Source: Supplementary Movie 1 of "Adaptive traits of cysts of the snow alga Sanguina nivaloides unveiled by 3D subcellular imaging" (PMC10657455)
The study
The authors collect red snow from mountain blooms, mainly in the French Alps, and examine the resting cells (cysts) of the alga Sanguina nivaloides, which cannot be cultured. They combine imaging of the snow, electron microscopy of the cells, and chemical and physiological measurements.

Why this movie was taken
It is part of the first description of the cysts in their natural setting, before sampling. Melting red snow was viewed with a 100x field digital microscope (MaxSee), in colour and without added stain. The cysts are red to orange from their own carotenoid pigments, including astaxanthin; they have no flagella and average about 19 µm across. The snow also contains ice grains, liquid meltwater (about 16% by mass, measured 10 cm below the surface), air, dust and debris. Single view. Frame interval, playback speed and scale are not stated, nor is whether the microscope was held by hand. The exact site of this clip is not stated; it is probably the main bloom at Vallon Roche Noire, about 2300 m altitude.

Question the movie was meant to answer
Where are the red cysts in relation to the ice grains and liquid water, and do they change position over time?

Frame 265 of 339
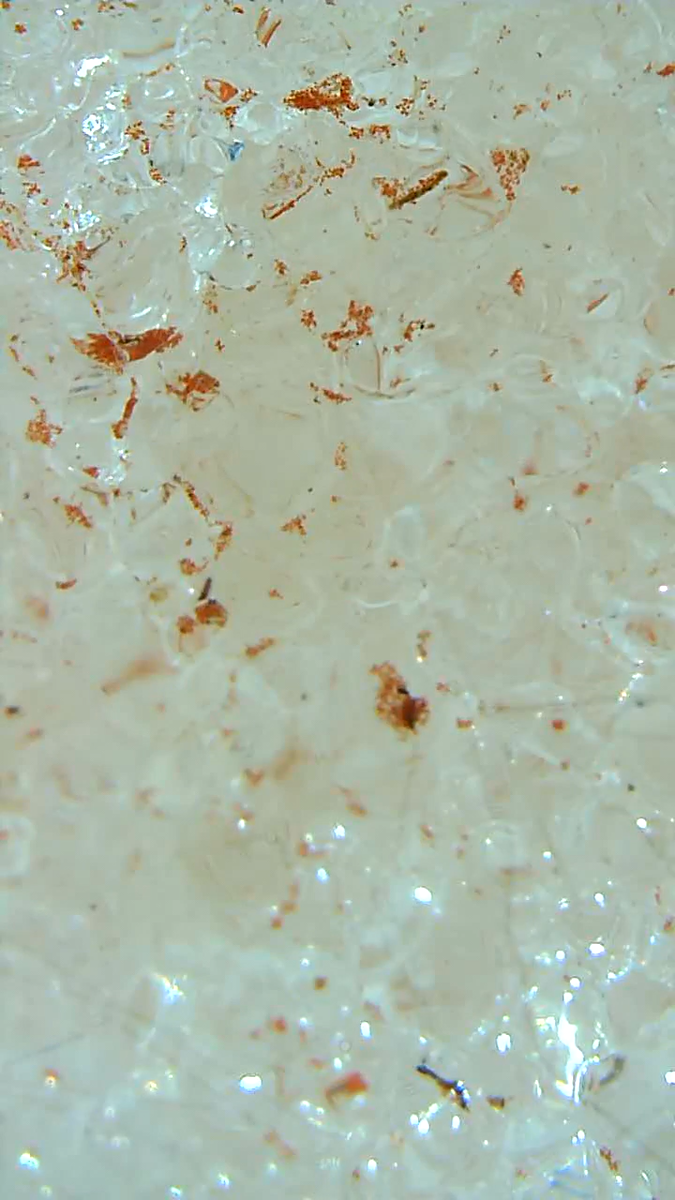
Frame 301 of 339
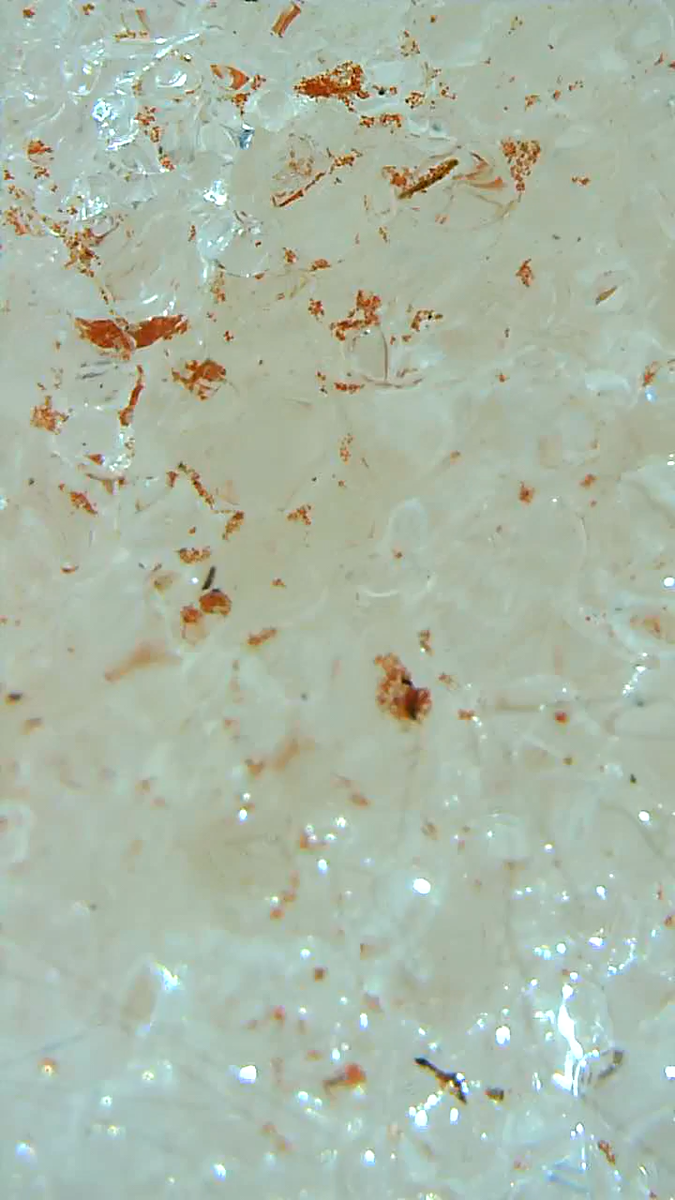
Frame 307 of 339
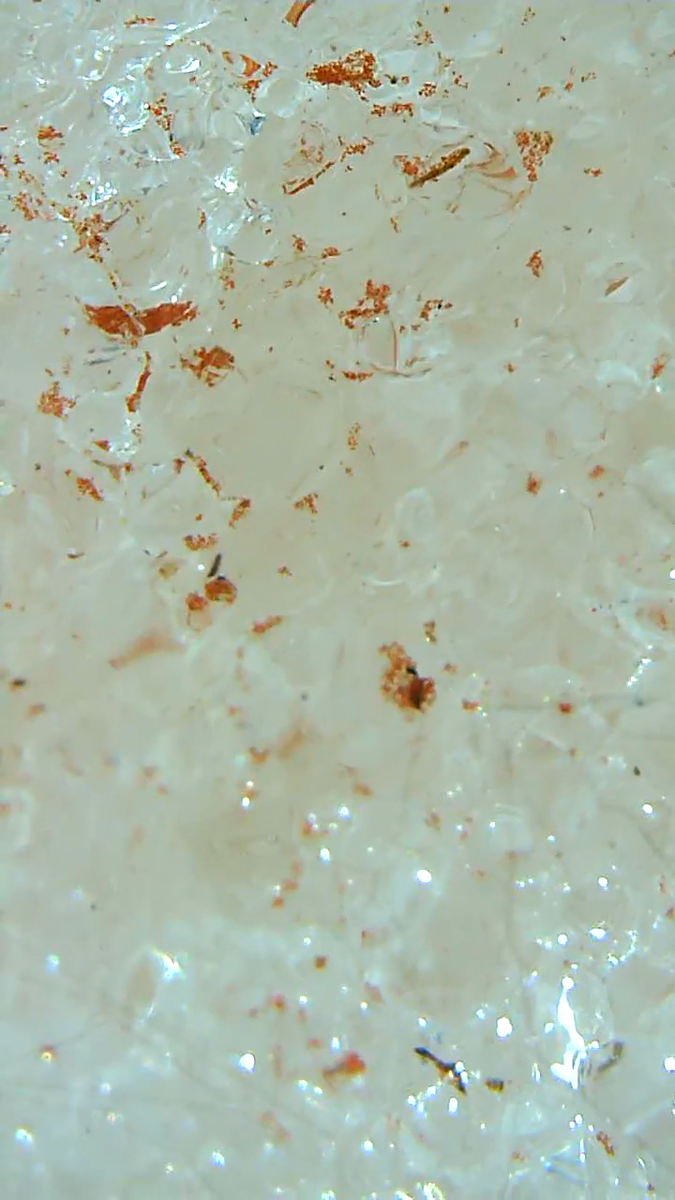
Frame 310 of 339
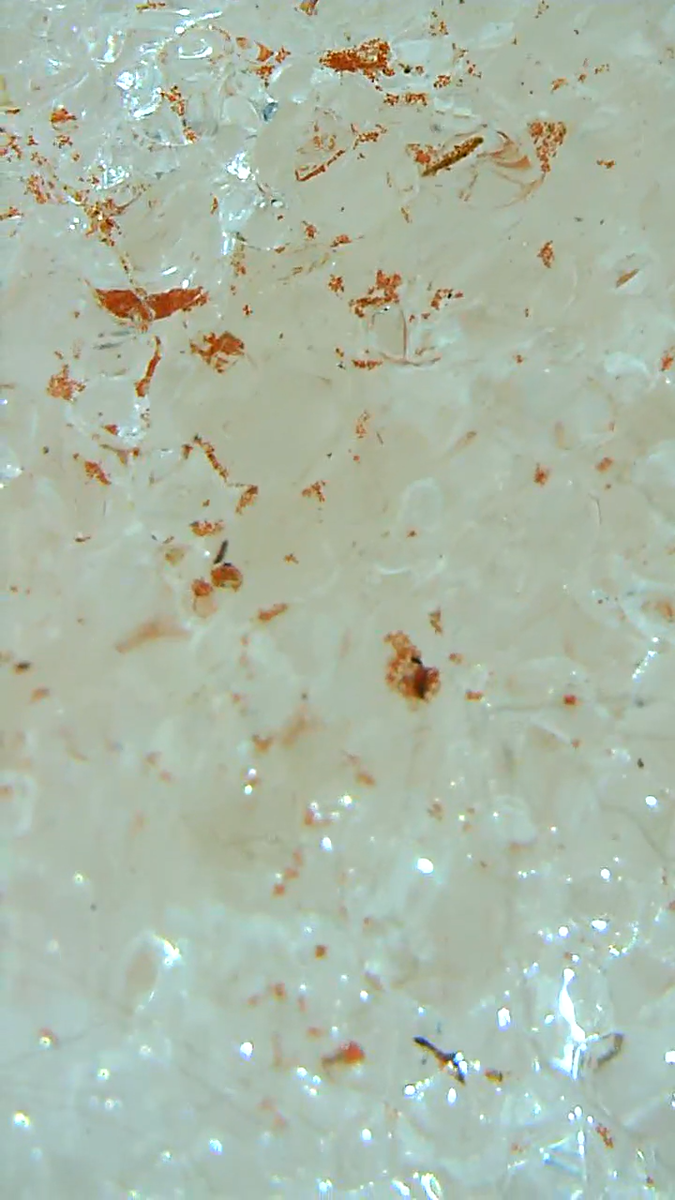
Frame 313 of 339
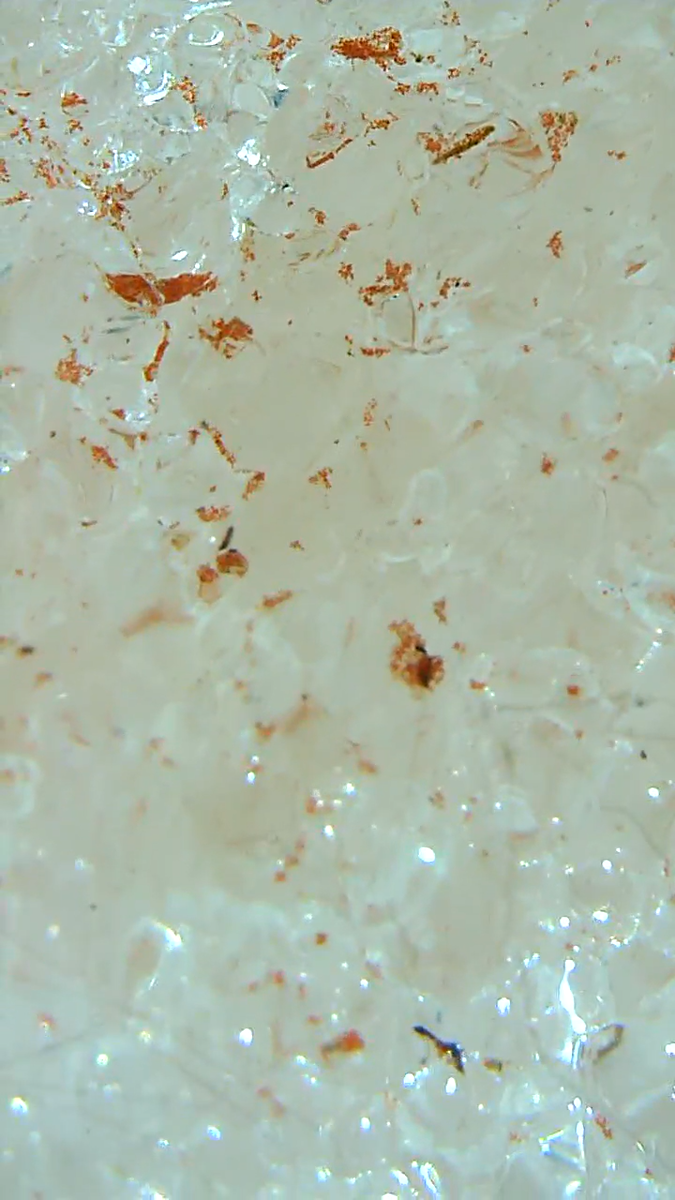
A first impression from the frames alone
Distant liquid films change in the same frame step, once without an obvious jolt. Pigment changes at separate sites within one frame step at 256-257 (pore and streaked fragment) and again at 314-315 (pore, grain beside the left-hand clump, lower block patch). Rapid view motion accompanies only the second event, so a jolt cannot easily explain both. Avalanche-like meniscus jumps are known in other porous media. If the water films here are hydraulically connected, one jump could change the wetness around many cysts at once. Much of the pigment change is probably refraction.

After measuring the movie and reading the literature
Melting red snow rearranges in sudden multi-site jumps
In one clip of melting red snow, red patches at several places changed appearance within the same video frame in two events, one of them spanning most of the view, probably because water-air surfaces jumped, though the cause was not tested.

Snow-algal cysts cannot swim, so where they live depends on the water around ice grains. The source paper says cysts ride microscopic currents and cites this movie. The first reader instead noticed separate red patches changing together.

Two limits come first. A count of patches more than 100 px apart did not exceed chance for either event, although the shuffle was biased high. The tests needed for cause, such as dyed water, pressure, a fixed mount and finer timing, cannot be run on this clip.

Within those limits, both reported events (2 of 2) are real same-frame, multi-site steps. Outside codec keyframes, frames 315 and 257 have the largest and second largest abrupt change of 320 transitions. At 257, three of three sites complete about 90% or more of their change in one step; at 315, five of eight do, while three ramp. At 257 the streaked plate at the top narrows and a wedge appears in the pore. At 315 the pore wedge dims, streaks appear in the left grain, and the block-shaped patch far below fills in. Only 315 is widespread: the top and bottom of the view both have their largest change there, with clean sites about 930 px apart, while the middle is unremarkable.

The claim that a jolt cannot explain both is weak. A small movement pulse spans 256-259 and begins one frame before the step. Frame 315 lies within a long, nearly rigid turning and sliding of the whole field. Yet movement is not the whole story. Three larger pulses (90, 133-134, 170) gave no comparable change, the next four biggest changes after the top three occurred with little movement, and a grain edge jumped at 177 with the view still.

I infer that water-air interfaces were close to instability and snapped, probably helped by movement. Most of the change looks optical, with images of pigment altering while nearby clumps appear to stay put, though this was judged by eye. Whether connected water passed one jump to distant films, one slip shook several, or one interface was seen repeatedly (likeliest at 257) is undecided.

Sudden meniscus jumps with distant response over millimetres are known in other porous media (PMC10769832). What is left as new is narrow: two such-looking events in one clip of red snow. I found none reported for snow, but the searchable snow-physics literature was thin.

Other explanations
1. Hydraulic coupling with no mechanical trigger (17%). For: same-frame steps far apart at 315; 244 hints at several sites without motion; non-local response over millimetres is known elsewhere. Against: both strong events accompany movement; no water link, pressure or order within the frame was measured. Coupling plus a mechanical trigger cannot be separated from the main account.
2. One interface or one moved grain seen several times through ice (17%; more likely for 257). For: 257 sites lie within about 165 px; separated-patch counts do not beat chance. Against: 315 sites are about 930 px apart with the middle field unremarkable.
3. Viewing-angle effect, mirror images switching as the view turns (10%). For: images are refracted and speed correlates. Against: equal or larger motion in adjacent frames makes no such step, and five sites would have to switch together.
4. Cysts physically swept by current (2% as the main cause). Not excluded for some specks; no cyst was tracked.
5. Codec, duplicate, dropped frame or focus (1%). Against: not keyframes, continuous motion, sharpness steady, objects visibly change shape.

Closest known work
Nearest opened: PMC10769832 (selected passages). Air-water drainage in a porous sample: one Haines jump makes other menisci move, with cooperative effects over at least several millimetres. Same: sudden interface jumps with distant response at millimetre scale. Different: measured fluids and timing in a consolidated medium; no ice, melt, algae or view movement. Left as new: only that same-frame changes of this general look occur in melting red snow, in 2 events of 1 clip.
Abstract only, not opened: PMC7776970 (multiple displacement events), PMC5496895 (Haines jumps in fractures), PMC12077220 (snow-algal swimming). Source PMC10657455 (opened): currents carry cysts; no jumps. Searches for wet-snow pore imaging gave no direct match, but snow physics is thinly covered there.

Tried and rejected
- Raw frame difference: dominated by 20-frame keyframes and view motion.
- Ranking with keyframes: 301, 321, 261 look like events; excluded.
- Separated-patch shuffle: came out against distant synchrony for both events.
- 177 as a distant jolt-free coincidence: rejected; only the area around (606,187) steps cleanly, (154,105) and (1013,151) ramp.
- 244 as jolt-free multi-site: unresolved; three weak steps and one stronger partial step (0.74), not checked in close crops.
- 297: partial step, then ramp, during growing motion.
- A jerk specific to 315: x translation reverses briefly (0.34, -0.88, 0.09 px), but similar irregularities occur nearby.

